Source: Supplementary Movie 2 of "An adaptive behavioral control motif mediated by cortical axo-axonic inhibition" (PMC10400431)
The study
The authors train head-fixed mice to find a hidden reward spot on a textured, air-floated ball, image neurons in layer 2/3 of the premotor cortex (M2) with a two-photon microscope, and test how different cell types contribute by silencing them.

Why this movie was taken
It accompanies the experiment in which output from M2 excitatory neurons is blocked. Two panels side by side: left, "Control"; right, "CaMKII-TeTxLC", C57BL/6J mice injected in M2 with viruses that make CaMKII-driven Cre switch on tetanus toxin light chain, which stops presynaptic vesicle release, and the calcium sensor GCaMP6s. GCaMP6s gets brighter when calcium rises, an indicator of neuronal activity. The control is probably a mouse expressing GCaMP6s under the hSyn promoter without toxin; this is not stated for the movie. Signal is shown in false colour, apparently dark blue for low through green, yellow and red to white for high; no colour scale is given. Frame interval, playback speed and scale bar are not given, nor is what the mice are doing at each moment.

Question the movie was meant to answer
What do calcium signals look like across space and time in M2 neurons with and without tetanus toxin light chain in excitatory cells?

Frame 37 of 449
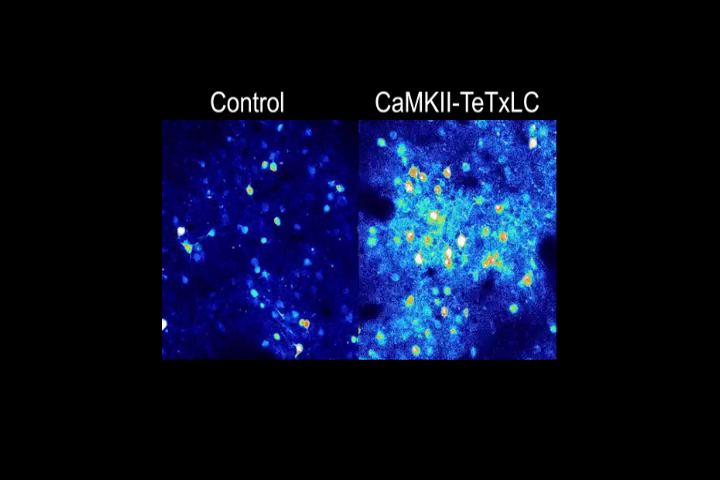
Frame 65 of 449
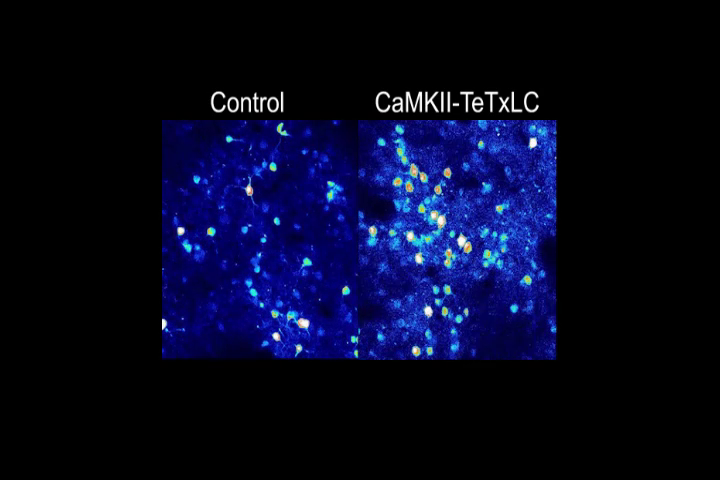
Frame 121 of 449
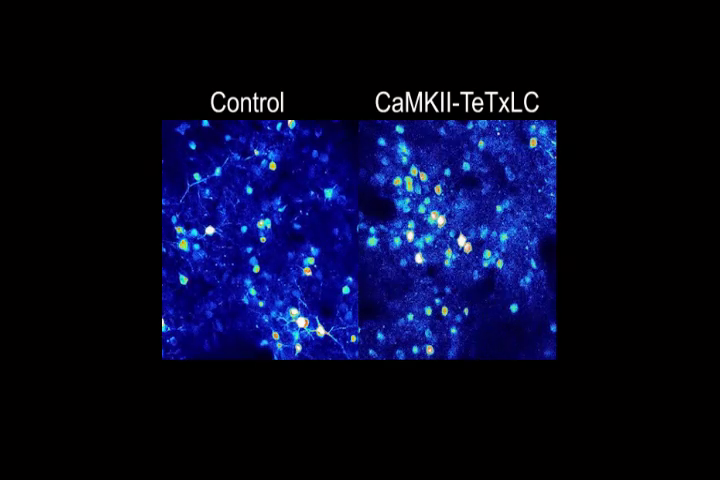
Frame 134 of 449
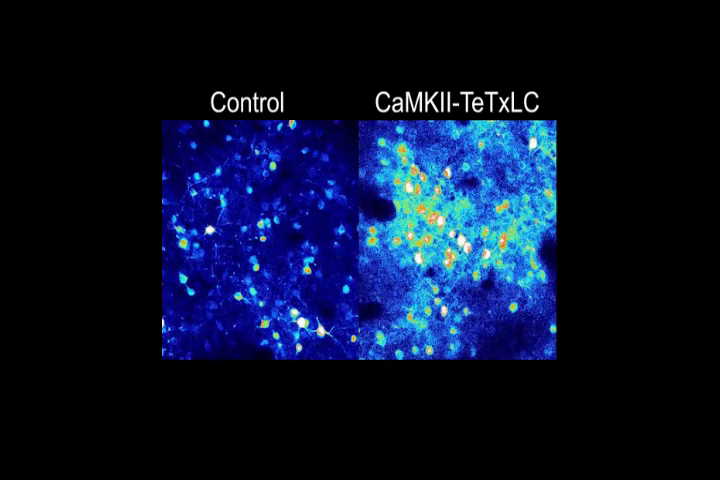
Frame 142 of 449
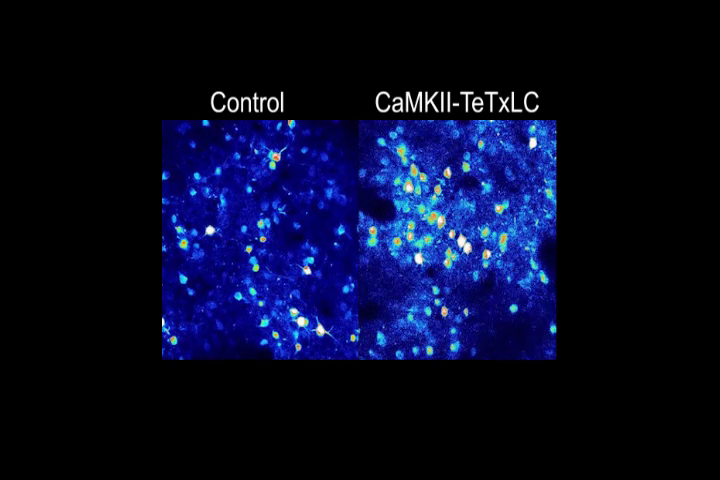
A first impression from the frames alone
Broad synchronous surges persist, and look exaggerated, when excitatory output should be blocked. Seen: neuropil and many somata rise together near 42, 134, 205, 222, 352, 386-396 and 432, while control lights single cells or local groups over mostly dark neuropil. Known: TeTxLC cleaves synaptobrevin, so poisoned pyramidal cells should barely excite each other. Inference: local recurrent excitation seems unnecessary for the synchrony. Shared long-range input, loss of feedback inhibition (interneurons no longer driven), gap junctions or unpoisoned cells could create it. Blocking output may remove a decorrelating influence. Only one field per condition is shown; expression, behaviour, depth and display scaling are unknown.

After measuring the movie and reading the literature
Cortex surges together despite silenced excitatory output
In the one filmed mouse whose excitatory premotor neurons were given a release-blocking toxin, groups of cells rose together eight times, against three weaker times in the one control mouse; why is untested, though lost recruitment of inhibition is a plausible cause.

Tetanus toxin light chain stops a neuron from releasing transmitter but not from firing. Giving it to excitatory cells of premotor cortex should remove both their mutual excitation and their drive to local inhibitory cells. The movie could hint at which loss matters more, but it shows one field per condition, and the tests of cause are missing: no matched sensor, no running trace, no interneuron recording, no release assay.

What is seen is solid for these two fields. Toxin neuropil surges repeatedly (frames 42, 134, 205, 222, 269, 354, 387-396, 432) by 0.7-1.2 of baseline on a display scale; control stays at or below 0.33. Images do not shift, vessels stay comparatively dark, and surge maps differ, so this is not a gain step or splice. Cell bodies take part. With the paper's own neuropil weight, the same rule finds 8 coactive events in the toxin field, peaking at 26-49% of 70 cells, and 3 in control, at 23-24%. Mean pair correlation is 0.18 against 0.05, and 0.19 against 0.04 when cells are matched for signal size.

Some measurements cut the other way. More than half of the raw correlation (0.38) is shared neuropil. With full subtraction, 36 of 70 toxin cells follow their field against 25 of 70 controls, a modest gap. Coupling to the opposite half of the field hardly separates the panels. At 392-397 cell bodies barely join.

Coactivation therefore coexists with toxin expression, and imaged cells probably carry toxin because their sensor needs the same Cre. That design also makes sensor and labelling differ from the presumed control. Normal M2 follows running bouts, and toxin mice accelerate more. Lost feedback inhibition under shared input is my preferred account, at about 35%. It is borrowed from CA1, where Cre-dependent toxin in pyramidal cells reduced feedback inhibition and produced abnormal population events, and from this paper's PV-cell silencing, which raised positive pairs to 96% from 63%. Expression and display, locomotion, and GCaMP-related interictal-like events remain live.

The source shows the movie but plots only behaviour for this group in the figures and tables opened. The nearest known result is the CA1 study; what is left as new is one neocortical example. If it repeats across mice, the group used to show that M2 output is needed for learning also had abnormal M2 activity. The decisive test is Flex-GCaMP with and without toxin, aligned to running, with interneurons in the same field.

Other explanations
1. Expression, optics and display: different GCaMP construct and injection volume, brighter and noisier toxin neuropil (noise 0.0175 vs 0.005), unknown panel scaling. For: neuropil subtraction removes over half of the correlation. Against: static scaling cannot make time-locked changes; contrast survives removal of saturated ROIs and matching of ROI variance. About 0.25 as main cause; very likely adds to the size.
2. Locomotion: normal M2 population activity follows movement bouts (Extended Data Fig. 2b); toxin mice have higher acceleration with unchanged speed (Extended Data Fig. 1c,d). Surges may be bout starts, and the control mouse may have moved differently. Untestable here. About 0.2.
3. Interictal-like activity from GCaMP6 or viral load: such events exceed 0.1 Hz and show in two-photon field means (PMC5604087). The one-frame jump at 222 fits; multi-frame rises (193-205, 348-354) fit less well. About 0.1.
4. Incomplete toxin action, toxin in some interneurons through promoter leak, or untransduced neurons still exciting each other. Not excluded; about 0.1. Leak into PV cells would resemble the paper's PV-TeTxLC group.
5. Gap junctions: no evidence found; <0.02.
6. Splice, lateral shift or gain step: rejected. Axial motion is unlikely, not directly measured.

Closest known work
Nearest: PMC10928166 (opened by passages). Same toxin logic (CaMKII-Cre mice, Cre-dependent TeTX), pyramidal cells remain excitable, feedback inhibition falls, larger ripples and local population spikes during movement. Differs: CA1, electrophysiology, events local. Left as new: one example in neocortical layer 2/3, by calcium imaging, with surges over most of one field. It also cites chronic CA2-TeTX mice with synchronous hyperexcitability (not opened).
PMC10400431 (source, opened): PV-TeTxLC in M2 gives hypersynchrony; a different silenced cell.
PMC5604087 (opened by passages): GCaMP6 epileptiform events seen in two-photon field means; no toxin, transgenic lines.
PMC10780870 (opened by passages): TeTX in newborn dentate granule cells lowers PV activity and raises activation; fMRI and c-Fos.
PMC11911141, PMC7612118 (abstract openings only): Snap25 silencing in layer 5; no layer 2/3 synchrony in the part seen.

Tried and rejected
Splice, duplicate frames, lateral shift; uniform gain or offset (18); colour inversion (raw green and rank correlation agree, 39); saturation (39); unequal ROI activity (variance-matched, 40); one dominant surge (leave-block-out, 40); pure neuropil haze (reduced, not abolished; 17, 40). Failed as a discriminator: opposite-half soma coupling, 0.22 vs 0.17 (27). Same field as Fig. 3c: no match by eye, rotations untested. Seconds are not recoverable, so no event rate is claimed. Earlier misreading corrected: Fig. 3h gives 96%, not 97-98% (42).

